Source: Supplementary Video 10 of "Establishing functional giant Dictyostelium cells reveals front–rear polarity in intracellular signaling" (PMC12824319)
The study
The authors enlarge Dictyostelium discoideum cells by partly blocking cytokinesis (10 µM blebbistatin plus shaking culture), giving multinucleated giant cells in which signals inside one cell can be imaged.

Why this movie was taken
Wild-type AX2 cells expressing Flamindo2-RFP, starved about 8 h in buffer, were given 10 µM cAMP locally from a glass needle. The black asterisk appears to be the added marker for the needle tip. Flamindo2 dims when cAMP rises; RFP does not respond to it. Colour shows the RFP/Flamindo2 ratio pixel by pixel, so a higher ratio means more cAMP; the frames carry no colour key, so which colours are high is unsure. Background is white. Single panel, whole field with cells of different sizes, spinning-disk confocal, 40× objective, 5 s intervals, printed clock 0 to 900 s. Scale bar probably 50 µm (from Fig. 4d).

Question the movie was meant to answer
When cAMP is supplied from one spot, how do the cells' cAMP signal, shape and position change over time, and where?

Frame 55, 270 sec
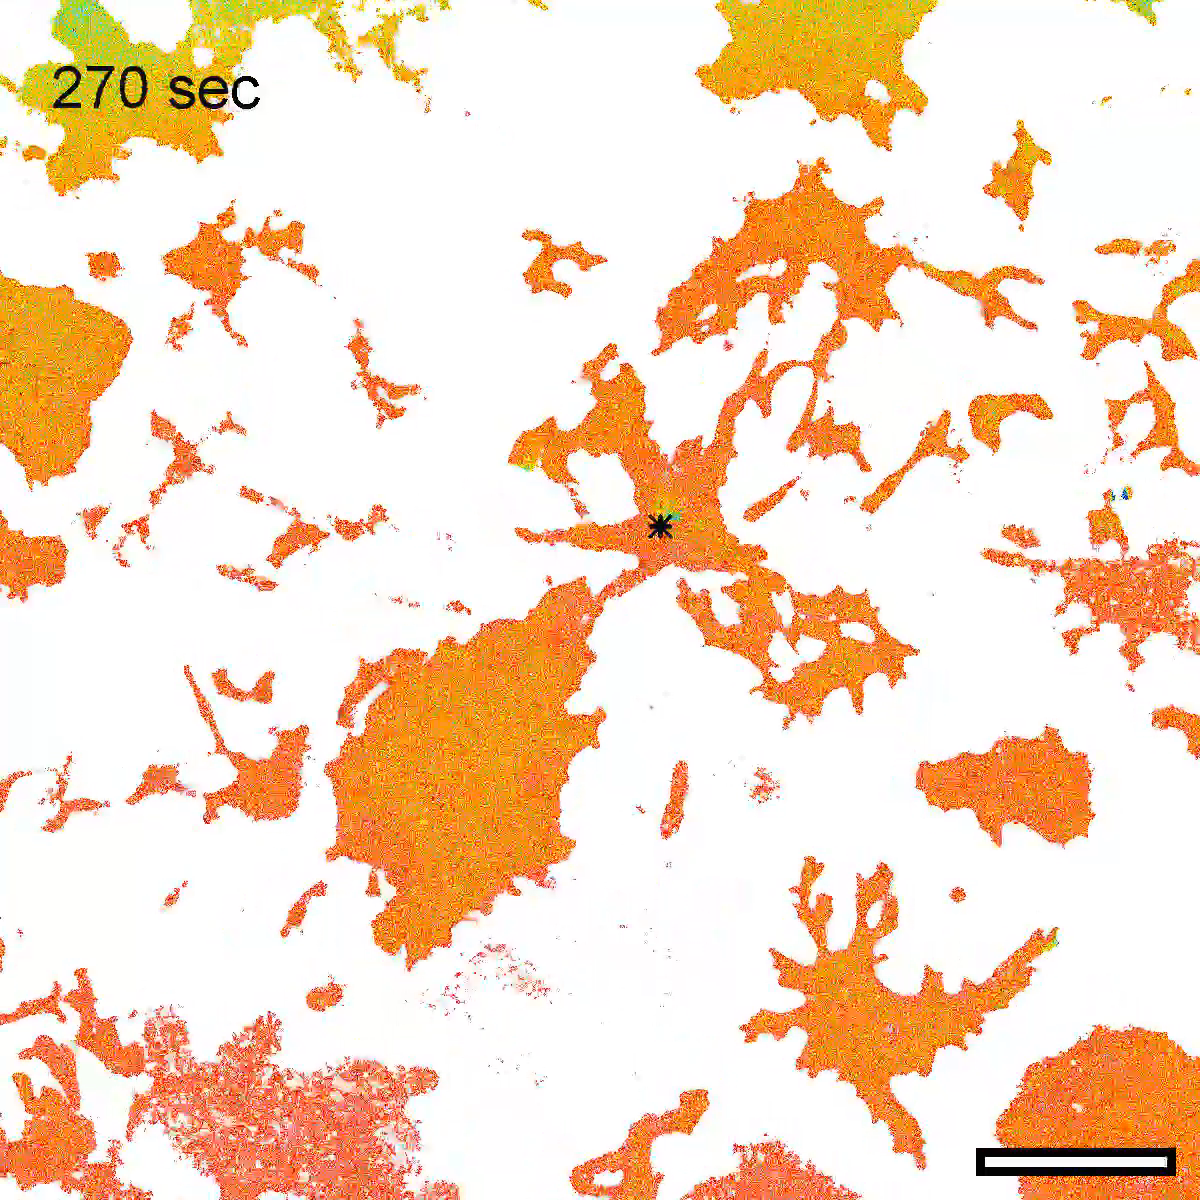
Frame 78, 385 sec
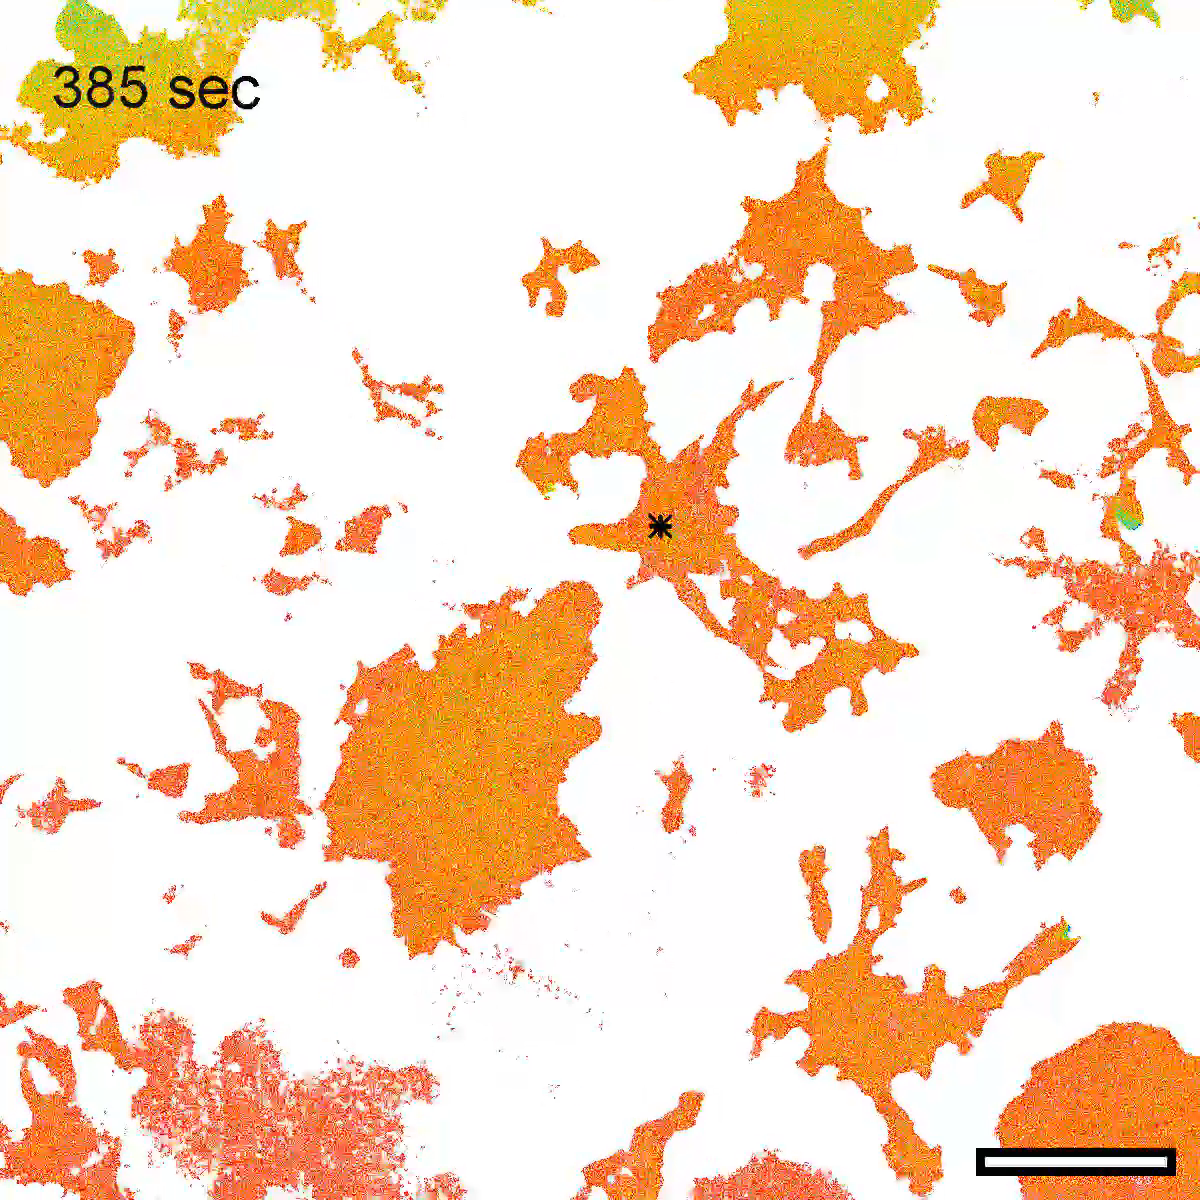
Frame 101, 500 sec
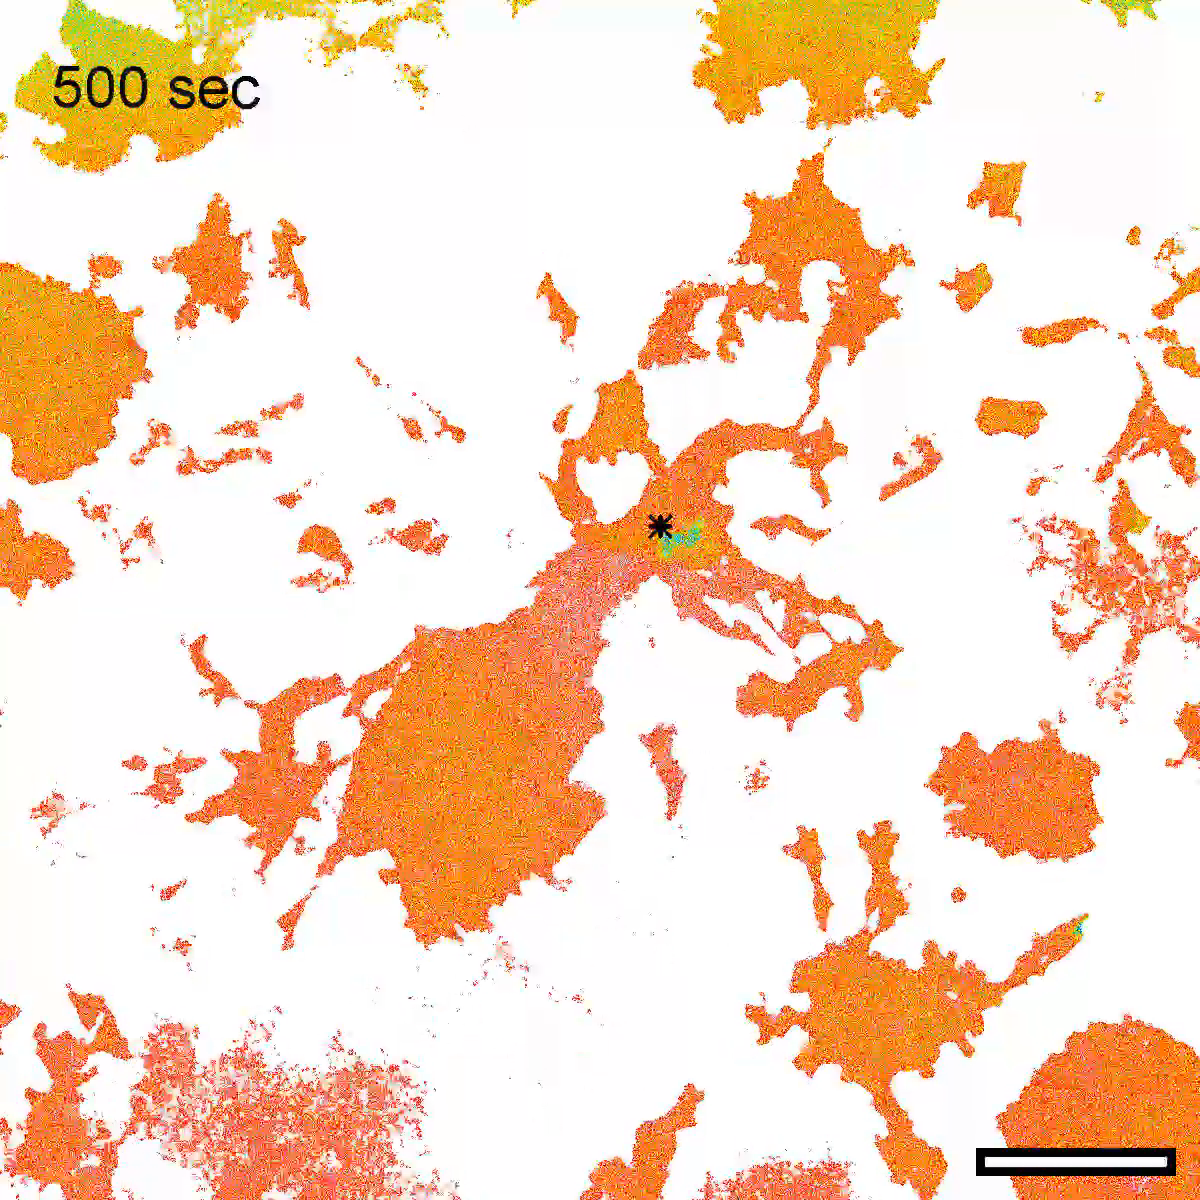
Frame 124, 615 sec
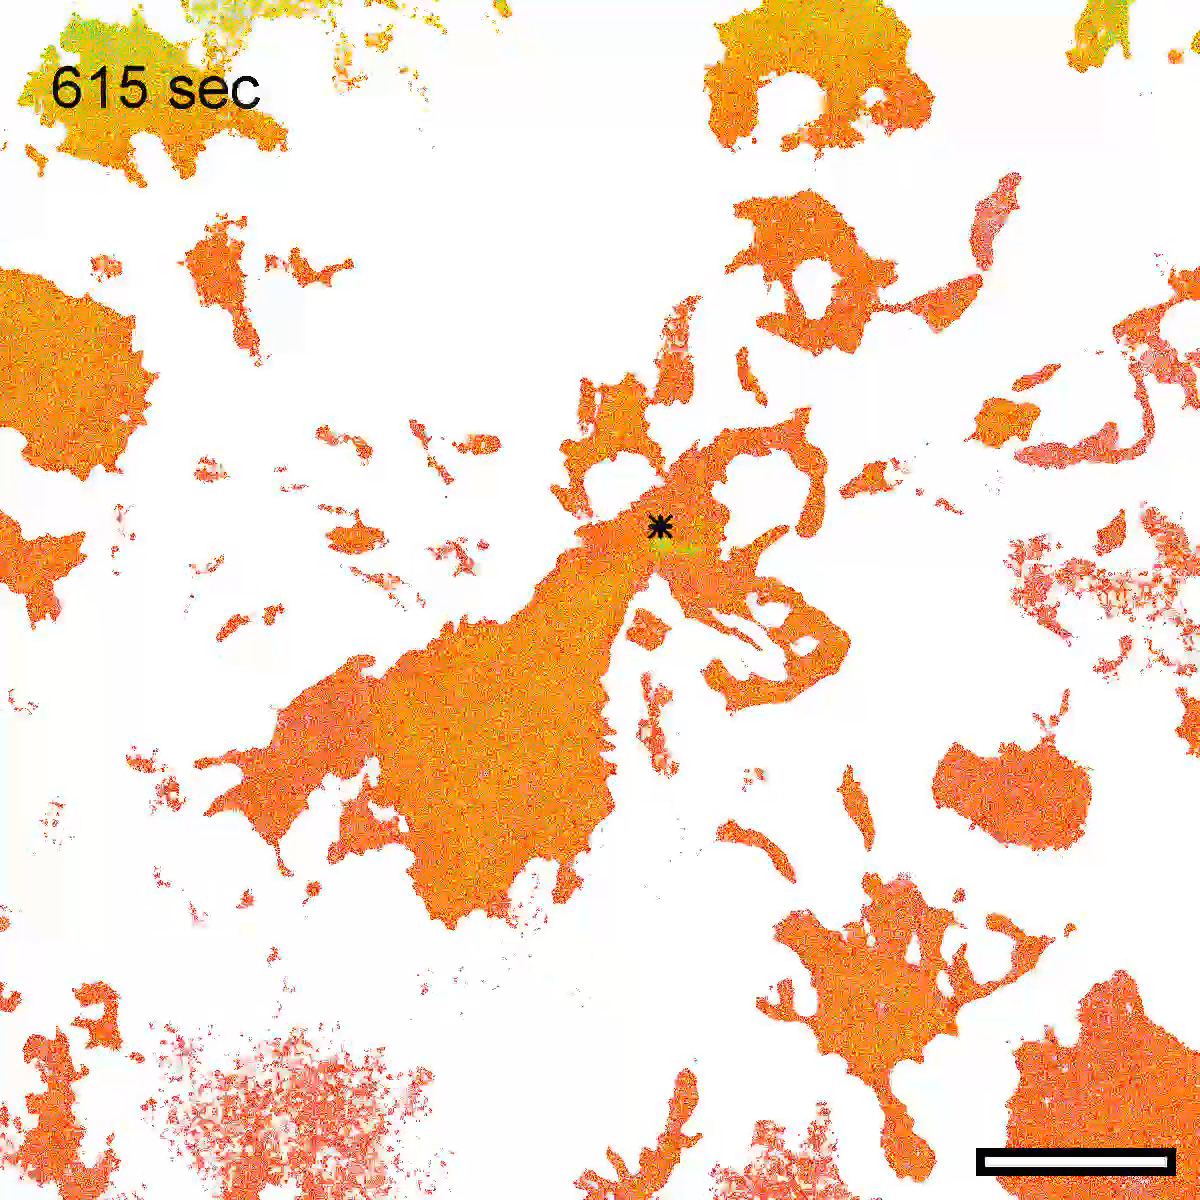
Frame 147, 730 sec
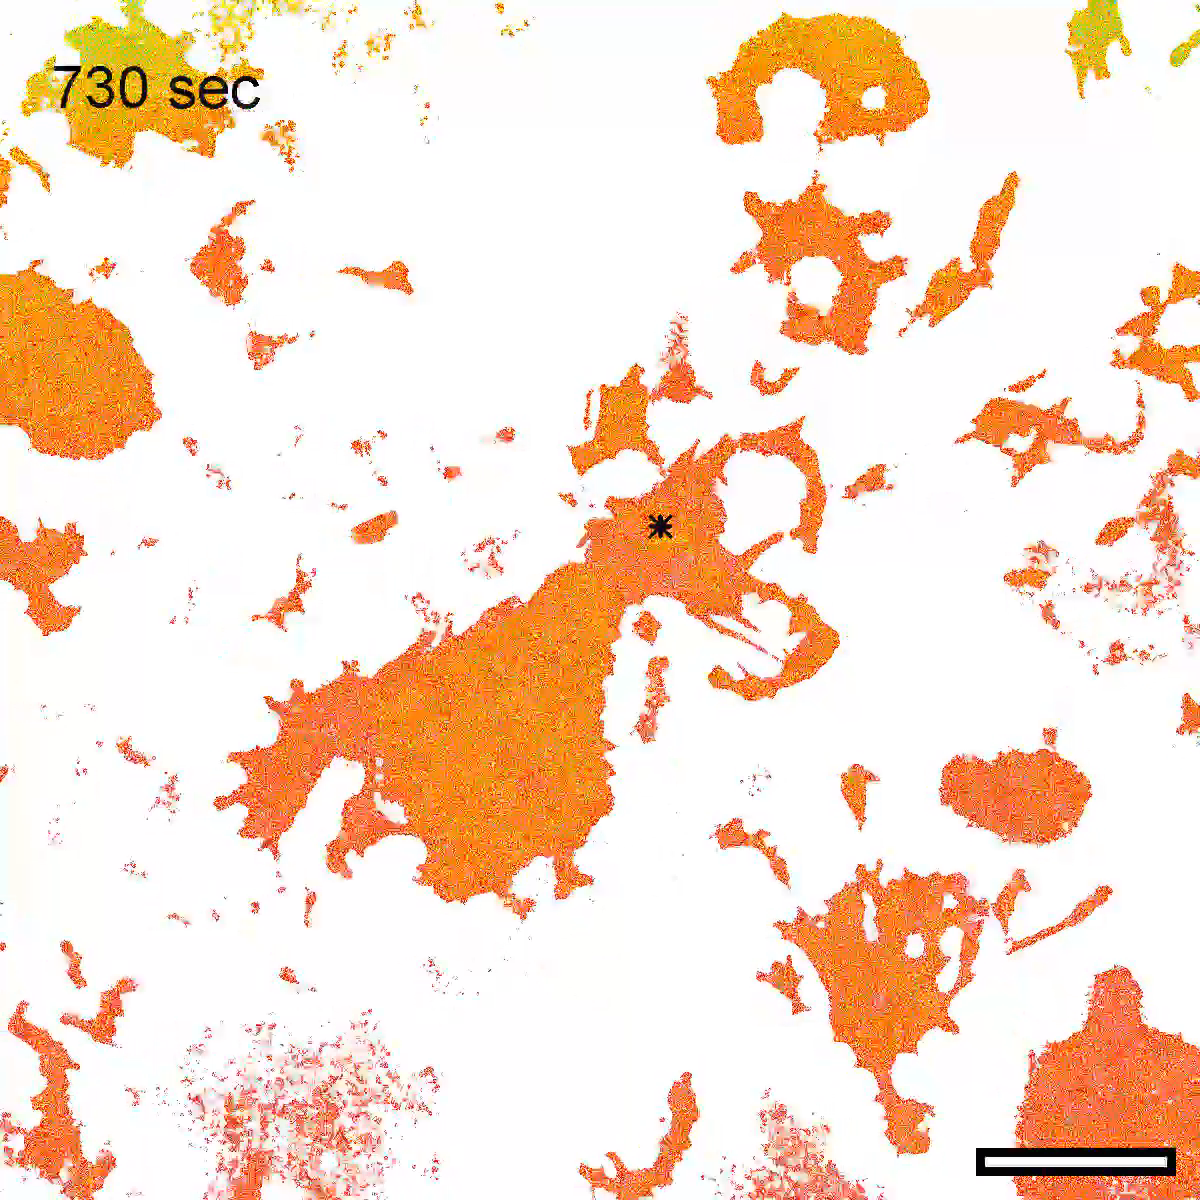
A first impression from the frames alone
The relay wave may be ignited by the approaching giant cell, not by the cell already covering the needle. Seen: for over 400 s the needle cell sits on the tip without a pulse spreading from it. At about 435-440 s the shift appears at the giant cell's advancing corner, before contact, and the wave is then followed outward through neighbours. Inference: cells at the tip are probably adapted to constant cAMP, while a fresh edge moving up the gradient sees rising cAMP, the stimulus that is known to activate adenylyl cyclase through cAR1. A giant cell might also have enough membrane and secretion to start a wave alone. So the trigger may be the cell's own movement into the gradient. A natural pacemaker beat, or an unseen secretion event by the needle cell, could also explain it.

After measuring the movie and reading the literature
Giant cell's approach probably did not trigger wave
In the one wave seen in this movie, the giant cell's corner is the first place with a strong cAMP rise, but that corner had stood still about 23 micrometres from the needle for some 90 seconds beforehand, and its earlier, larger advance to the needle set off no wave, so the idea that its approach started the wave is not supported.

A starved Dictyostelium cell that senses cAMP makes and releases more, so a pulse passes from cell to cell. Here a needle supplies cAMP and another cell lies over its tip. The first reader saw the pulse begin at the corner of a nearby giant cell and proposed that the cell's own advance into the gradient lit it. There is one wave and one giant cell to judge by. The deciding tests (injector log, raw channels, repeat waves) cannot be run on these files.

The order of events is largely right. With the paper's colour key, the corner's rise is strong and sustained from 425-435 s, 10-15 s before the outlines meet at 440 s. The cut-out movie of the same cell agrees. The rise then enters thick cytoplasm at 470-510 s, so it is not only a thin-edge effect, and most distant cells follow later.

The cause fails on timing. The corner stood about 23 µm from the tip from 320 to 415 s. It began to extend at about 420 s, together with the signal; by 425 s it had gained about 2 µm. At 5 s sampling I cannot say which of the two leads. The movie holds its own comparison: from 65 to 175 s the same cell's protrusion went from 24 µm away to contact. The thin front rose modestly, but no wave entered the cell. It might have been refractory then, so this is strong but not final evidence.

Whether the corner is truly first is uncertain. A thin process on the needle cell's south flank flushes at 405-425 s and fades, and a low-ratio spot beside the tip deepens from about 395-405 s. The flush is weak: about 2 sd once thinning is allowed for, and a control edge fluctuated as much. It neither proves nor excludes an earlier start. Against my reading, the earliest clear half-rise is at the corner.

Other movies give no support (0 of 1). In Video 8 the wave starts at a giant cell's far edge and lower lobe, with no cell seen advancing onto the needle. In Video 4 a giant cell fires with no needle shown. Published work shows spontaneous firing and waves every 5-10 min.

The best reading is an ordinary relay pulse near the needle to which the giant corner responds. Its trigger is untested: the needle was pulsed but no pulse times are given. The paper says synthesis starts near the stimulus but Fig. 4 does not plot this wave. Seen: order of the strong rises, stillness before onset, an earlier approach without a wave. Inferred: relay as the cause.

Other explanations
1. Approach into the gradient ignites the wave (first reader), about 8%. For: corner has the first strong rise; it is moving when the rise becomes strong. Against: 0 of 2 advances by this cell support it cleanly. In the first (65-175 s) the protrusion went from 24 µm to contact; the front band rose modestly (10.5 to about 11.1, up to 11.3 at 215 s, in thin cytoplasm) and the thick region only from 9.90 to 10.27, reaching 10.2-10.4 up to 285 s during a slow field drift, against 10.2 to 11.4 in the wave. In the second the corner had gained only about 2 µm by 425 s. Caveat: the cell may have been refractory in the first, since stimulus onset is set at 0 s.
2. Injector pulse or changed leak near 395-420 s, about 25% (a route within the best explanation). For: pulsed delivery, spot change at tip. Against: no record.
3. Spontaneous firing of the rested giant cell or a neighbour, about 30% (another route). For: Video 4, published periods. Needle-side release has the remaining 10%.
4. Thin-edge artefact only: about 5% for the wave (it enters thick cytoplasm), about 50% for the process precursor.
5. Wave from outside the field, about 5%: outer regions mostly rise later. The origin fit cannot separate needle, process and corner (rms 24-27 s).
Undecided remainder about 17%.
The first reader's 'adapted needle cell' is untested: published responses to 1 µM cAMP persist, while those below 10 nM adapt.

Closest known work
PMC12824319 (source; opened): same wave; claims the rise starts near the stimulus; does not ask which cell starts it.
PMC4938087 (opened, passages): nearest for the physiology. Relay response to added cAMP, adaptation at low dose, more persistent response at 1 µM, refractory period 5-10 min, waves every 5-10 min. Differs: uniform stimulation of normal-sized cells.
PMC10027319 (opened, passages): spontaneous firing, circular waves from changing sources, light-triggered pulses that relay or fail. Differs: no cell moving up a gradient as the trigger.
PMC6408547 and PMC10865387 (abstracts only): models of spontaneous centres and adaptive relay.
Left as new: nothing established. No paper found tests a cell's own advance as a wave trigger, but this movie does not support that idea; the search covered open papers only.

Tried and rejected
Fixed boxes placed with a wrong offset were discarded. Origin regression did not discriminate sites. The whole-field first-crossing map has 9% false positives (0.1% near the needle), so only the needle area was used; it also flags small cells elsewhere before 445 s, not interpreted. Raw edge means confound thinness with signal, so depth-matched bands replaced them. Distances of 10.8 µm in a check are the mask limit once the outlines merge, not true distances. Not run: a full noise distribution for thin processes across the field.

